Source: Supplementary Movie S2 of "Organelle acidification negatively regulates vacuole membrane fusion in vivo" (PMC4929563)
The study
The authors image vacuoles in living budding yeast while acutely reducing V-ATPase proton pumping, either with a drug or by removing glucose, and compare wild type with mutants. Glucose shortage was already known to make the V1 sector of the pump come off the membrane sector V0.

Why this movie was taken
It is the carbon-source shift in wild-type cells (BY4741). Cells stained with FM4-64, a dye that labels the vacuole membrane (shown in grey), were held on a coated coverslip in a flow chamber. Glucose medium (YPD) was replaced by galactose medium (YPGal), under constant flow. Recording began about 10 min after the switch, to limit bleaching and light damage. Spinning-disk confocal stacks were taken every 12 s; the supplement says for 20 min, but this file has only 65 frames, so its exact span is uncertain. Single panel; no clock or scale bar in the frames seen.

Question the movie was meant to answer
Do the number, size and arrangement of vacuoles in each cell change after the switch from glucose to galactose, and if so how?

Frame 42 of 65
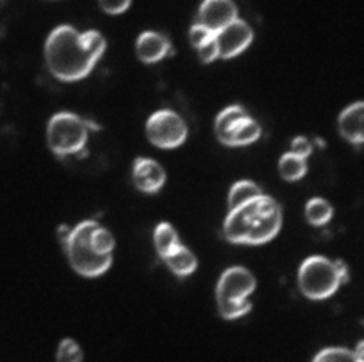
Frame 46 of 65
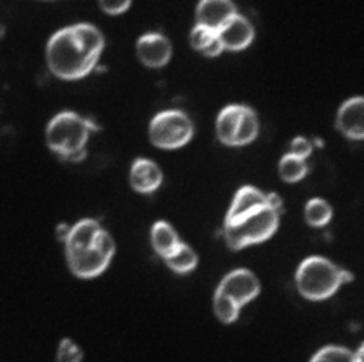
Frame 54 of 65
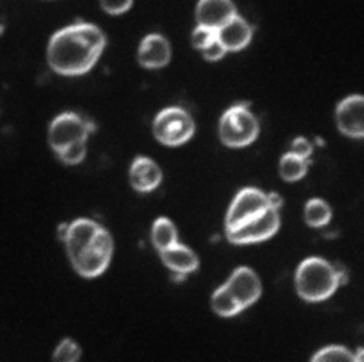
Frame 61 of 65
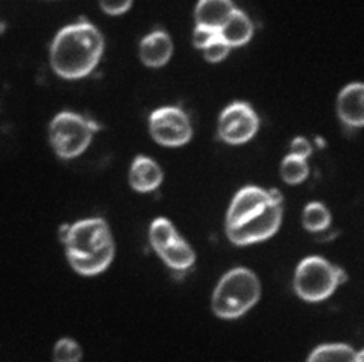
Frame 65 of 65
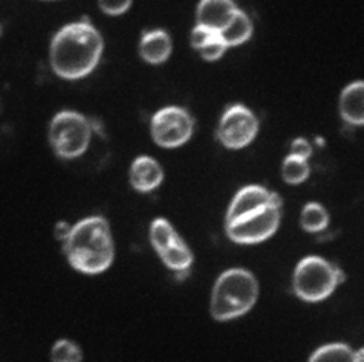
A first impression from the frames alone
A long, flat internal membrane sheet persists and seems to pivot about the end nearest a docked vacuole. Seen: the band stays straight, very bright and nearly full-width for about 20 frames (about 4 min if 12 s per frame). Its left end repeatedly leaves and meets the border and its tilt changes, while its right end stays near the small docked vacuole. Known: in yeast rim fusion the boundary membrane is released into the lumen (PMC6299085). Inference: a free sheet should drift, tumble, curl or vesiculate, so this one may still be hinged at an unfused part of the rim, perhaps held by a three-way contact with the docked vacuole. That would be a long-lived, partly fused intermediate. A sealed contact seen at changing depth is not fully excluded.

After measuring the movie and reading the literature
A membrane sheet lingers after vacuoles appear to merge
In one yeast cell, the membrane between two vacuoles that appear to merge stays as a bright, nearly full-width sheet for at least four minutes with a steady tilt and one livelier tip, but the movie cannot show whether it is still attached at one end, wedged loose, or never opened.

The tests that would decide the hinge, z-resolved continuity and lumen-dye exchange, cannot be run on a maximum projection. One test that could be run came out partly against it.

What is seen, in one cell: when the large vacuole right of centre merges in outline with its upper-left neighbour, a bright bar takes the place of their contact. It is present in all 22 frames from 44 to the end, at least 4.2 min, with tilt varying by only 5 deg SD. It is the longest steady bar in a census of 13 tracked objects; the next two runs were false positives.

The first reader saw it pivot about its right end. The tips do differ: the left moves about twice as far as the right in three frames of reference, and the end-based stillest point lies at 0.9 of the way to the right. But when the ends are ignored and the core of the band is traced, it turns about a point near its middle in image coordinates, with no significant left-right difference (p=0.31); relative to the docked vacuole the point shifts right (p=0.03, autocorrelated frames). So part of the apparent pivot is a bending left tip. Nor does the left end clearly leave the border; dips are commoner at the right.

A freed contact membrane kept from tumbling is the best account: a loose disc wedged by its size (about 40%) or a flap still attached near the docked vacuole (about 35%). Smaller lumenal membranes in 2 of 2 neighbouring cells measured tumble freely, but they are not size-matched. A sealed contact (about 20%) is weakened by the rounded outline, not excluded. A bar lasting some 15 frames also occurs in one cell of the glucose control, with unequal tips, so neither galactose nor this docked vacuole need be the cause.

The source paper counts vacuoles, calls the transition 'usually direct' and shows endpoints. A flap attached at one end and severed at the other is already described by PMC9584418. What remains new is the measured persistence of a near full-width sheet in a single cell.

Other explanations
1. Sealed, unfused contact with a sliding or tilting rim: about 20%. For: no lumen-level dark gap at either end in projection; S1 has a similar bar. Against: rounded outline, hooked and shifting left tip. Test needed and not possible here: lumen-dye exchange.

2. Projection or registration artefact for the pivot only, or other structure: about 5%. The persistence itself is not explained by this. Image drift does not explain the tip asymmetry, which holds in three reference frames; the rigid pivot does depend on the reference.

Tumbling comparison: lumenal membranes in 2 of 2 other cells measured reorient much faster (axial circular SD 39 and 27 deg, median step 26 and 17 deg, vs 5 and 3 deg). They are smaller, so they show that tumbling can be detected but do not separate wedging from attachment. A size-matched free disc was not found. Microautophagic tube: not separately tested; unlikely because the bar replaces a vacuole-vacuole contact.

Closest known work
PMC9584418 (opened), nearest: 'A lumenally protruding tube or flap connected to the outside membrane on one end and severed on the other side is a structure formed after partial ... fusion of two vacuoles immediately prior to ILF formation'. Same: yeast, FM4-64, vacuole fusion, flap attached at one end. Differs: ESCRT mutants under methionine, heat or cycloheximide; no lifetime or motion measurement and no third vacuole in the passages read. Its videos and figures were not viewed.

PMC6299085 (opened): boundary membrane excised at the vertex ring and internalised; legends mark 'initial fusion sites leading to ILF formation'; videos of 5 min. No persistent hinged sheet in passages read.

Earlier vertex-ring and ILF papers cited by these (refs 28, 33, 34 of PMC9584418) were not found in the searches and not opened. PMC12085569 (search opening only): extended hemifusion diaphragms in mammalian vesicles; different scale and organelle.

Left as new: only the measured persistence (at least 4 min, near full width, one cell). The attached geometry is known, and is unproved here.

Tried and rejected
Rigid pivot at the right end: not upheld by the core-ridge test in image coordinates. First band segmentation merged band and rim. Docked-vacuole tracking by mask residue failed (SD 7 px) and was replaced by template matching. Common-intersection pivot fit uninformative. Convexity-defect depth did not discriminate. End-gap intensity could not decide attachment. S1 tip analysis: segmentation unstable (length/diameter 0.41-0.78), not relied on. Census gave 3 of 13 S2 objects with runs of 10 or more; two were false positives on viewing. Wrong crops in a check redone in checks. A check failed.

